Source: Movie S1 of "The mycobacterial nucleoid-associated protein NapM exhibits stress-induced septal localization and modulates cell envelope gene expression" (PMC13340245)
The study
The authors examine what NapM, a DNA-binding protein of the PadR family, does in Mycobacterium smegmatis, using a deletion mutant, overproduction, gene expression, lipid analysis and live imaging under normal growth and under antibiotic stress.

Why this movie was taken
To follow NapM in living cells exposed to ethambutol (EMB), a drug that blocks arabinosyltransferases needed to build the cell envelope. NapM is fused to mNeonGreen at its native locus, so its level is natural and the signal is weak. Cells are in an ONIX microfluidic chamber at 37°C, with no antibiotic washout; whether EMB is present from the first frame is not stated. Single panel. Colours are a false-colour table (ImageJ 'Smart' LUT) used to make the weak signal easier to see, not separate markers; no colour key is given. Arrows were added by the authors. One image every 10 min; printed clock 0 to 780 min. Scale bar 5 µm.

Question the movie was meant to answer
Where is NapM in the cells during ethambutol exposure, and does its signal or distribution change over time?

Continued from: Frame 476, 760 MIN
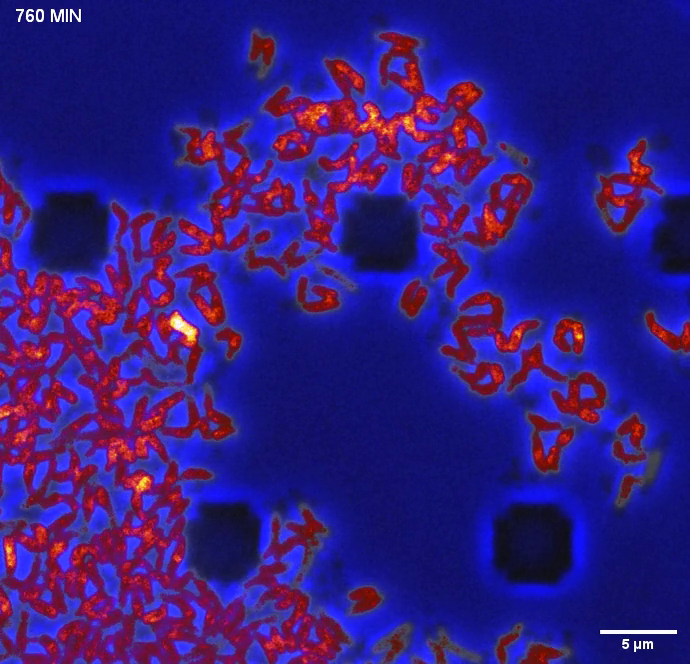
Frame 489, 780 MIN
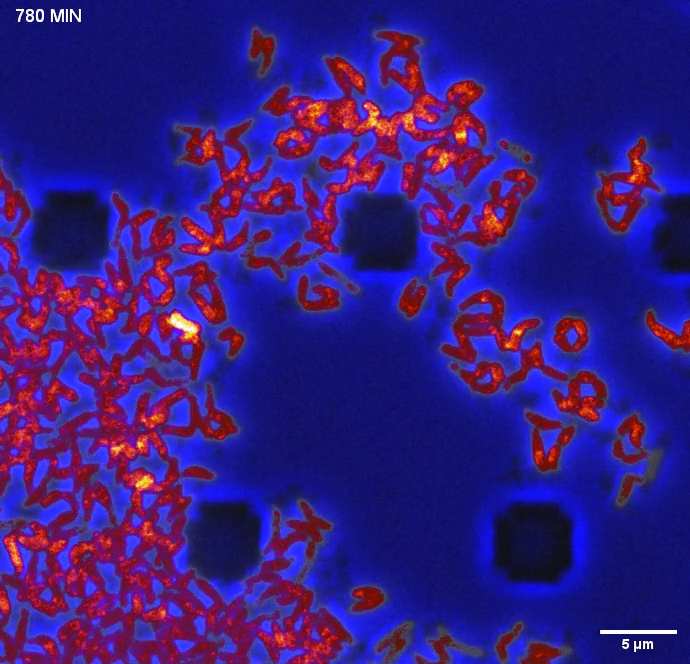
NapM's link to division gets one last supporting case: the hooked cell in the right-hand group keeps its spot through 770 minutes, then by 780 the spot is gone and the cell has closed into a rounded ring. That is the order expected if NapM gathers at midcell before V-snapping, probably at the septum itself, though DNA beside it is not excluded. A new spot appears in the upper colony's right flank, and its neighbour in the same group brightens; neither has visibly folded.

Thirteen hours end with many short, hinged cells. Growth has not been zero: the right-hand group, which gains no visible newcomers, covers about twice the area it did at the start, and that overstates growth because brighter cells outline larger. At the three-hour division cycle reported for untreated *M. smegmatis* [PMC8433163] it should have doubled about four times, so the result is consistent with ethambutol strongly restricting tip growth while septation continues. NapM remains high in most cells and strongest at the left colony's edge. The pale cells have not recovered, which suits lost contents, but death and the drug's role remain unproven without a viability marker and an untreated control.

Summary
*M. smegmatis* elongates from its poles, builds septa, and separates daughters by abrupt V-snapping. Ethambutol should starve the poles of arabinan. At 0 min the cells are slender rods, with patchy, weak NapM-mNeonGreen inside their bodies. From about 50 to 240 min NapM rises across most cells, at different rates, while rods keep folding into shorter segments with little lengthening. From about 300 min discrete spots appear, sometimes as a bar across the cell (410 min), and many mark the place of a coming snap (350 to 390, 390 to 440, 470 to 520, 550 to 580, 640 to 660, 700 to 780 min). A few cells snap without a visible spot (420 and 550 min). NapM stays high afterward; the drop at 680 min hits all cells at once and probably reflects imaging. A few cells turn pale from about 480 min and do not visibly recover.

Growth is slowed, not stopped: the isolated right-hand group and the upper colony each cover about twice their starting area by 780 min, an upper estimate because brighter cells outline larger. Untreated cells with a three-hour cycle [PMC8433163] should double about four times. Short, hinged cells dominate, as when ethambutol blocks apical growth but not division in related bacteria [PMC5296602]; this movie alone does not prove the drug is the cause.

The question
The movie answers largely. NapM lies within the cell body, first in patches (0 min), then along most of its length (150 min), with spots added from about 300 min (390, 410 and 770 min). Filling of the body fits either chromosome binding or diffuse protein; no DNA marker decides. The spots are probably septal: in companion movies, overproduced NapM forms thin bands across cells before they snap, and NapM gathers where DivIVA already sits. The signal clearly rises between 0 and 550 min, even in isolated cells, so crowding alone cannot explain it. How much it rises is unknown, because the colour table is not calibrated. The cause is also open: ethambutol raises *napM* transcripts in *M. tuberculosis* [PMC6377630], but stable protein may also be diluted less as growth slows, or stressed cells may become autofluorescent. No untreated control or drug start time is given.

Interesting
1. NapM spots precede many divisions, by one image to over an hour, as in the hooked right-hand cell (bright to 770, closed at 780 min). NapM probably gathers at the late septum, though DNA beside it is not excluded. Good confidence in the order, moderate in the place, low in the function. Test: image faster with DNA and FtsZ markers, and with NapM unable to bind DNA.

2. Cells shorten by repeated division while staying joined, often in rings, and sisters can divide 50 to 120 min apart (380 and 440, 380 and 500 min). Septation may outlast polar growth. Moderate confidence; drug dependence is unproven. Test: track lineages with and without ethambutol, labelling new wall with fluorescent D-amino acids.

3. Neighbours diverge: one cell of the far ring stays faint from 240 min and is evenly pale by about 510, while a site at the left colony's edge is exceptionally bright at 550 and 780 min. Pale cells may have leaked; bright ones may be overloaded with NapM, overlapping or autofluorescent. Low confidence. Test: add propidium iodide, include an untagged strain, and score regrowth after washout against NapM level.

